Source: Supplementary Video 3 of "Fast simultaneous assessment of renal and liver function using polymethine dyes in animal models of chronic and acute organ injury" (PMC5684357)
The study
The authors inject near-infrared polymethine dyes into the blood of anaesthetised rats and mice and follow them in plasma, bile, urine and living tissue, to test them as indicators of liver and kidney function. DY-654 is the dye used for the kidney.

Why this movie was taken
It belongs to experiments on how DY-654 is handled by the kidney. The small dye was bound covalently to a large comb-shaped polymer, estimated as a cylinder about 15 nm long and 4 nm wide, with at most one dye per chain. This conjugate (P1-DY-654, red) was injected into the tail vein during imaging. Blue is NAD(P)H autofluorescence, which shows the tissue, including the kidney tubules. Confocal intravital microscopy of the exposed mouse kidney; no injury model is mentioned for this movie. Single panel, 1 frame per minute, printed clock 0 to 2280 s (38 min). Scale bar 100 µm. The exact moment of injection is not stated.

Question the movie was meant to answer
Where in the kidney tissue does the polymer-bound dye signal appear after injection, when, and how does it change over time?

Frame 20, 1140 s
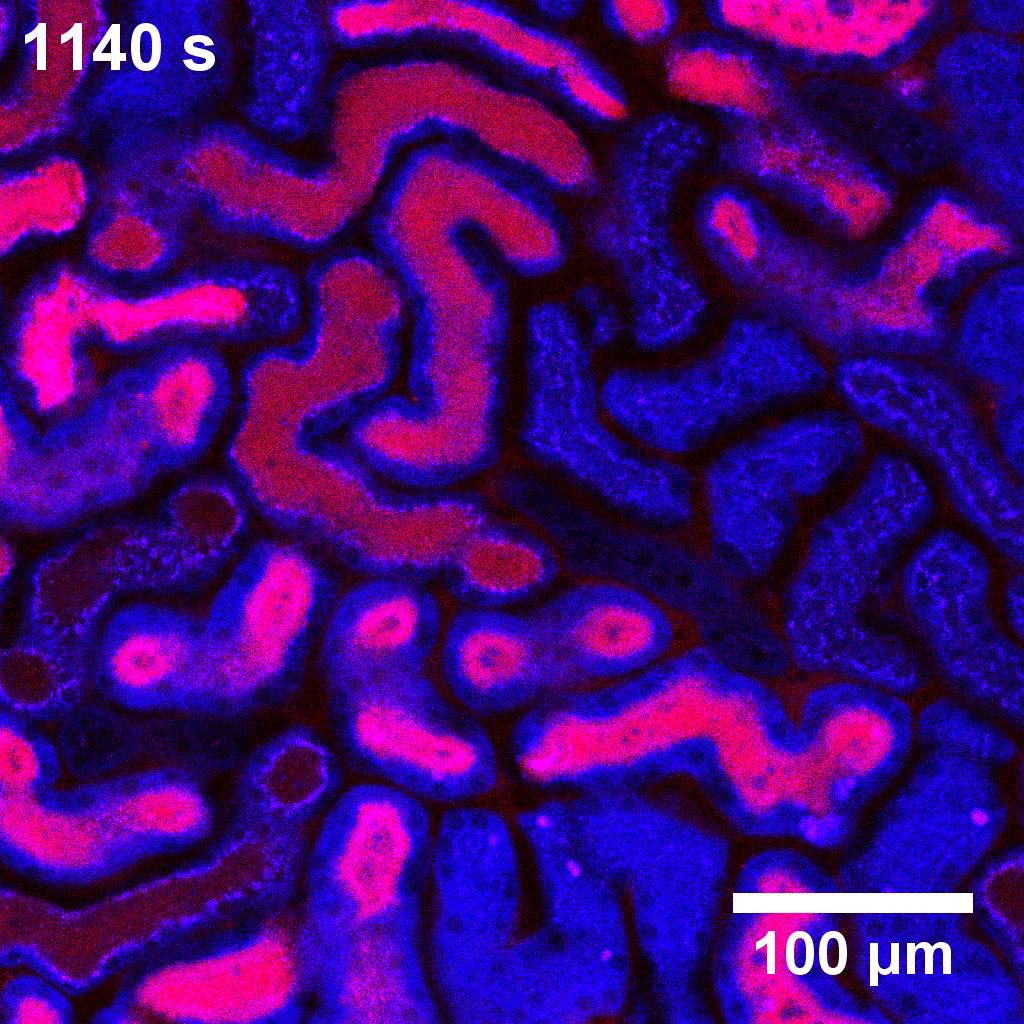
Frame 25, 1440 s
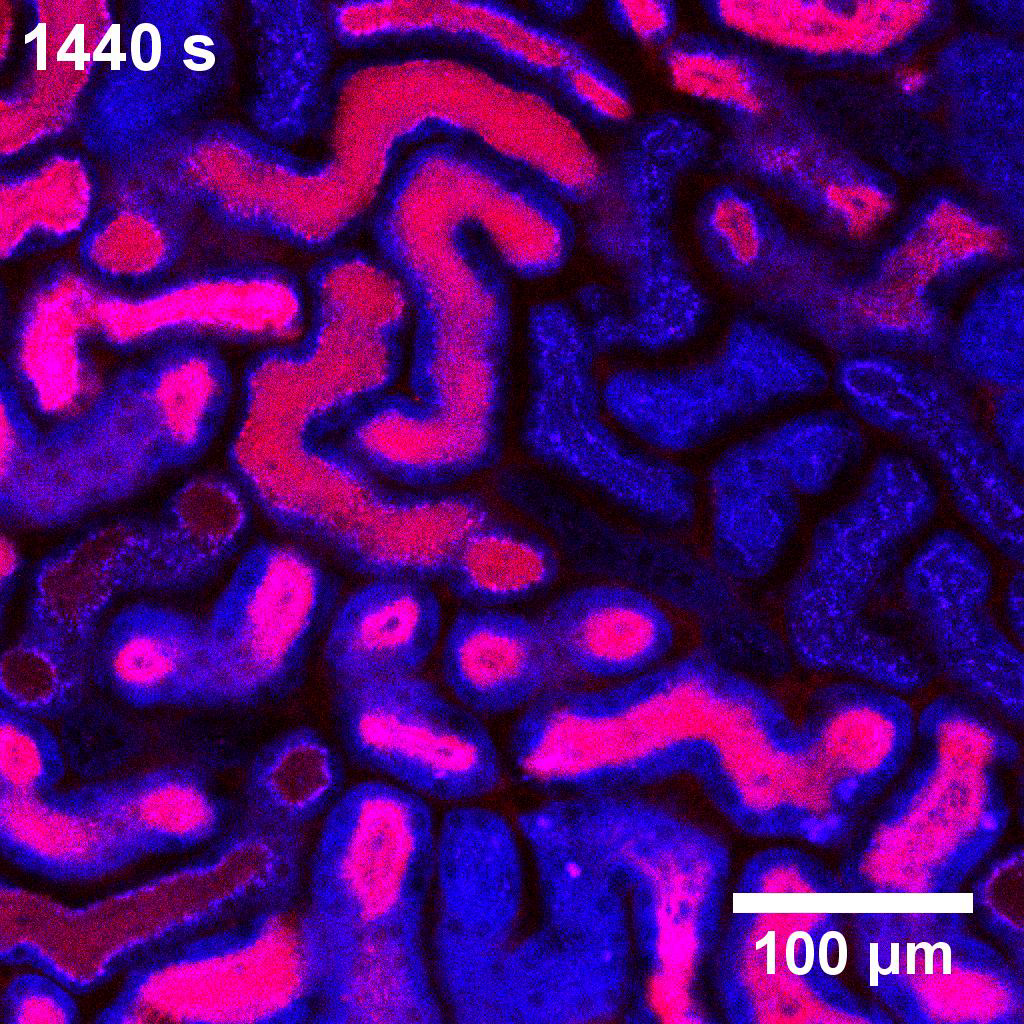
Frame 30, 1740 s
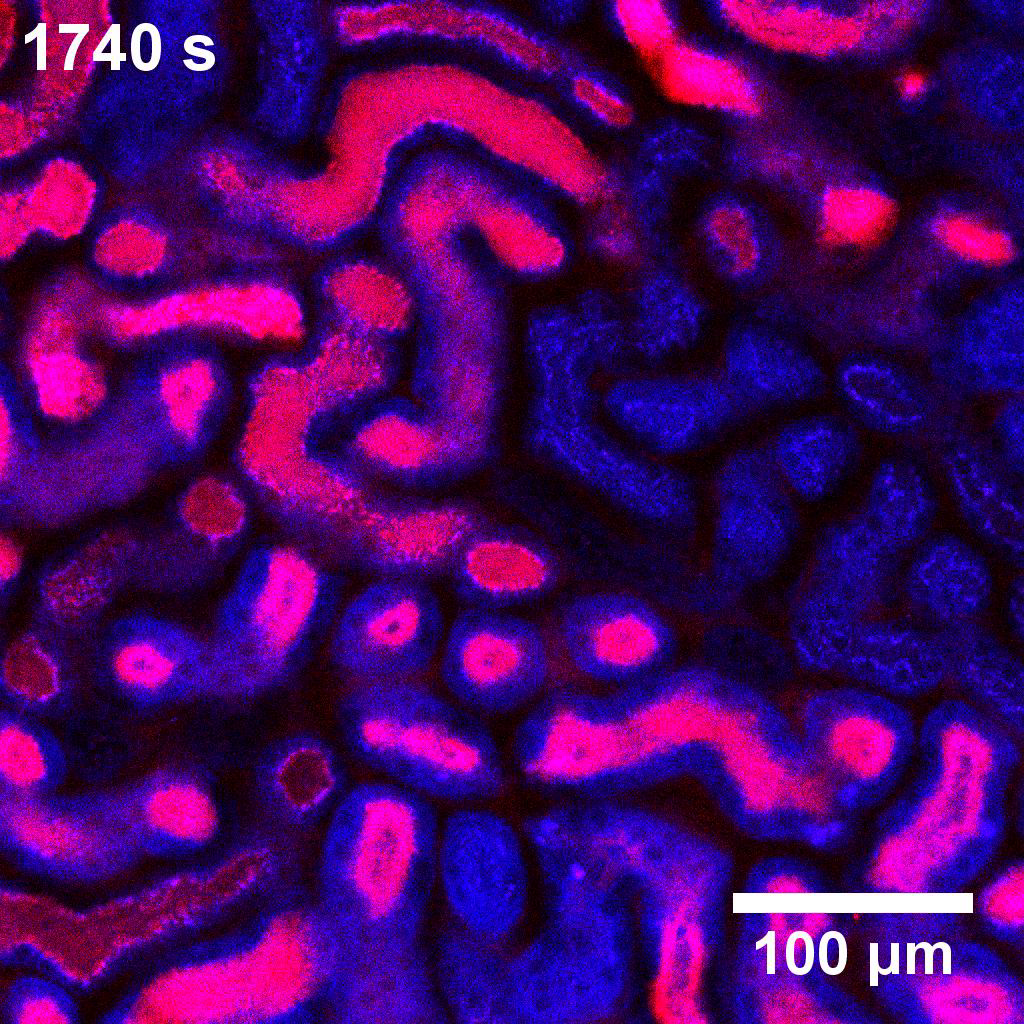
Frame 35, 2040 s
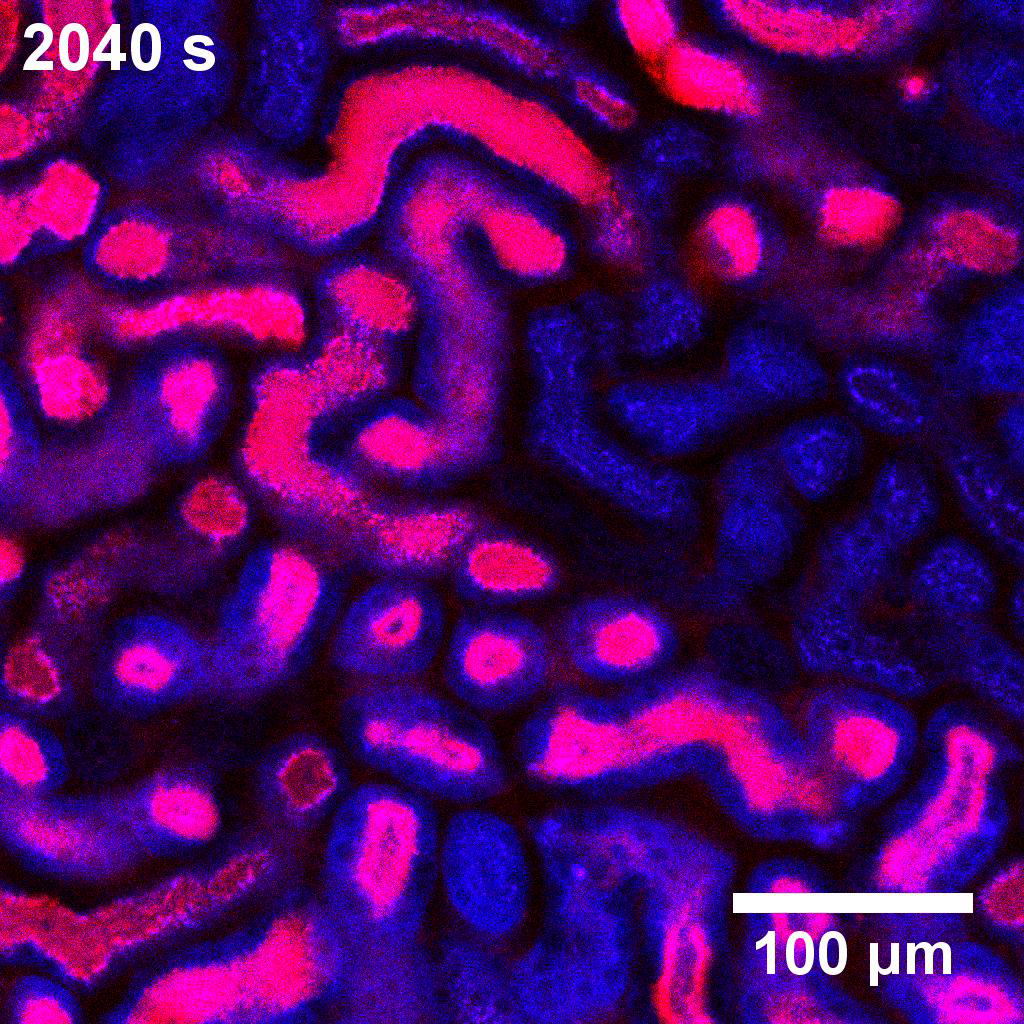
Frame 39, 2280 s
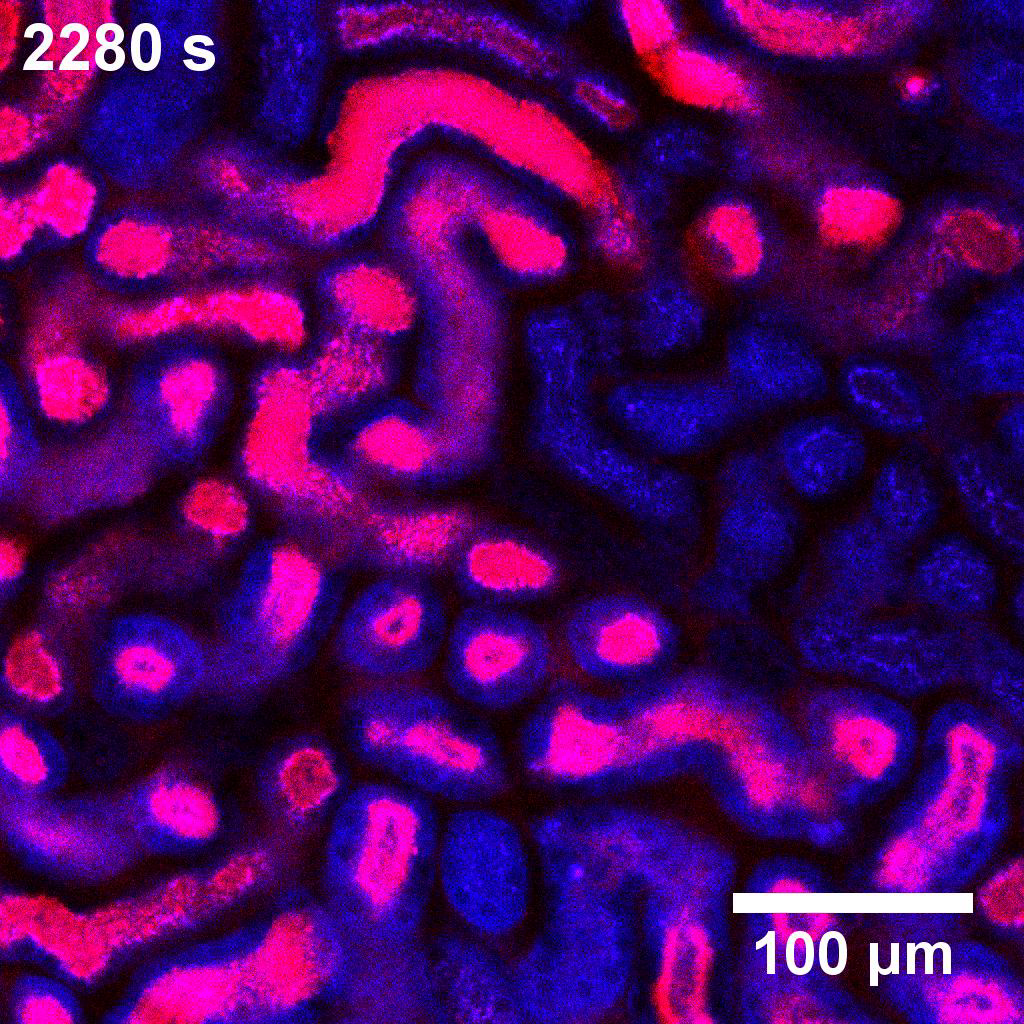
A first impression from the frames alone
A nephron receives a second discrete bolus when little conjugate is left in the blood. Seen: this tubule carried label from about 480-540 s and faded, then its profiles brightened abruptly at 1680-1740 s. Label next passed round the bend and filled the far limb by 1920 s while the bend dimmed. No second injection is mentioned. Inference: a slowly falling plasma level under steady filtration should give slowly changing luminal label, not separate packets. Filtration or outflow in this nephron may stop and restart, or label may have been held in an upstream segment and released. The right-edge lumen peaks at about the same time (1740 s), so a shared haemodynamic event is possible.

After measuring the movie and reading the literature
Dye moves through kidney tubules in late spurts
In one mouse kidney, about half an hour after a label was injected and when little was left between the tubules, a bright packet of it crept along one already-labelled stretch of tubule over about four minutes and halted; a few tubules in the paper's other two movies also filled more than once, so fluid there seems to move in stops and starts, for reasons the movies cannot show.

What could not be tested comes first. The movies record no glomerulus, capillary flow or pressure, and no z-stack, so the cause of the event, and whether the label was old or newly filtered, are open. The paper's Fig S3 image, which shows this conjugate, could not be opened.

What is seen is one event. By frame 20 red between the tubules has fallen from 54 to about 26 and stays at 23-25 over frames 28-33. Then a saturated packet appears in an elongated profile at frame 29, at the right end of the V at 30, in its right limb at 31, round the bend at 32 and in the left end at 33. The bend dims; the left end stays full to the last frame. Three of 31 labelled components passing a fixed refill test belong to this packet; one more is an early refill elsewhere. It is the exception in this field.

The first reader merged two profiles: the strong early label was in the elongated one, while the V was faint, then moderately labelled from frames 15-18. Their connection is unproven. The right-edge brightening at 1740 s falls on a focus step, so a shared event is not supported. That step also affects the V's first bright frame, but not frame 29 or frames 31-33.

The front averages 25-60 µm per minute. A mouse nephron at 7.45 nl/min should move fluid at hundreds of µm per second in a 20-30 µm lumen (assumed), so flow here was slow or interrupted.

The other movies support interruption but not in the same form. In the control, one chain fills at 740 s, holds about 100 s, empties, and the next profiles fill in the following 10-s frame; it later refills and empties again. A looser test finds repeats in 9 of 53 control components, an upper bound, because several are synchronous, and 2 of 23 in the injury movie. Against the reading, one-frame emptying is essentially absent in the main movie, and small focus dips accompany two control events.

The paper reports that segments become positive at different times, not that they refill. The nearest paper opened filmed debris moving forward and intermittently backward in severely ischaemic rat kidney. What is left as new is a late packet of filtered label entering already-labelled tubule and halting. Anaesthesia, exposure or pressure on the kidney are plausible and untested causes.

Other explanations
1. Newly filtered label from a glomerulus that restarts, concentrated by water reabsorption: about 0.35, overlaps with stop-and-go flow; the supplement gives about 30 min circulation, though gap red is near background by f20.
2. Focus shift: real at f30, could sharpen C and the right-edge lumen; does not explain f29 or f31-33. About 0.08 as full explanation.
3. Separate tubules: A/B and V may be unrelated (about 0.4). For C-D-E-F the continuous in-plane front argues against it.
4. Local plug, debris or lumen collapse and release: about 0.2 as cause of stopping. Blue rising with red fits debris, but bleed-through at clipped dye levels fits too. Against a universal debris signal: other first fillings change blue by -29 to +39.
5. Second injection or recirculation: about 0.03, no vascular rise.
6. Shared haemodynamic event at 1740 s: not supported here, because the other new profile coincides with the focus step. In the control movie several profiles do clear within f35-37, but with a focus dip at f35.

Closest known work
Nearest, opened: PMC8050301, rat kidney after severe ischaemia-reperfusion: luminal debris moves antegrade, intermittently replaced by retrograde flow. Same: intermittent luminal movement filmed in vivo. Differs: severe injury, debris. Left as new: a filtered dye packet refilling labelled tubule late and halting, in movies that include one without an injury model.
PMC9192459, opened: dye bolus timed along a tubule to get single-nephron filtration, about 7.45 nl/min in mouse. Differs: normal rapid flow.
PMC9522658, opened: late fluorescence in S2 and distal lumen after the blood signal has mostly gone, from S1 protein degradation. Same: late luminal label. Differs: gradual, protein-specific, no moving front.
PMC10713540, PMC10034006: abstracts only; tubuloglomerular feedback oscillations. Differ: blood flow, not observed tubular arrest.
PMC8210690 (no match), PMC12542942, PMC8988037: opened by keyword, nothing equivalent in the passages returned. The search covers only the open part of PubMed Central, so older micropuncture work was not searched.

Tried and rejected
First ROI set was displaced by the display's 20-px title strip; redone. The first two-peak detector flagged many main-movie regions, mostly a dip near f18-19 with gradual recovery where focus also changed; replaced by the stricter test of a check, which leaves 4 of 31. The detector for movies 1 and 2 is looser (over 120, below 50, over 120 again) and its counts include field-synchronous control-movie regions after about f100 (e.g. 5 of 9 with second onset f101-118 plus others), so 9/53 is an upper bound for independent events. My earlier statement that the AKI movie lacks a repeat was wrong: a check shows one pair refilling. My earlier 'near stasis' claim for all kidneys was too broad and is withdrawn. One AKI ROI in a check lay outside the image and is void.

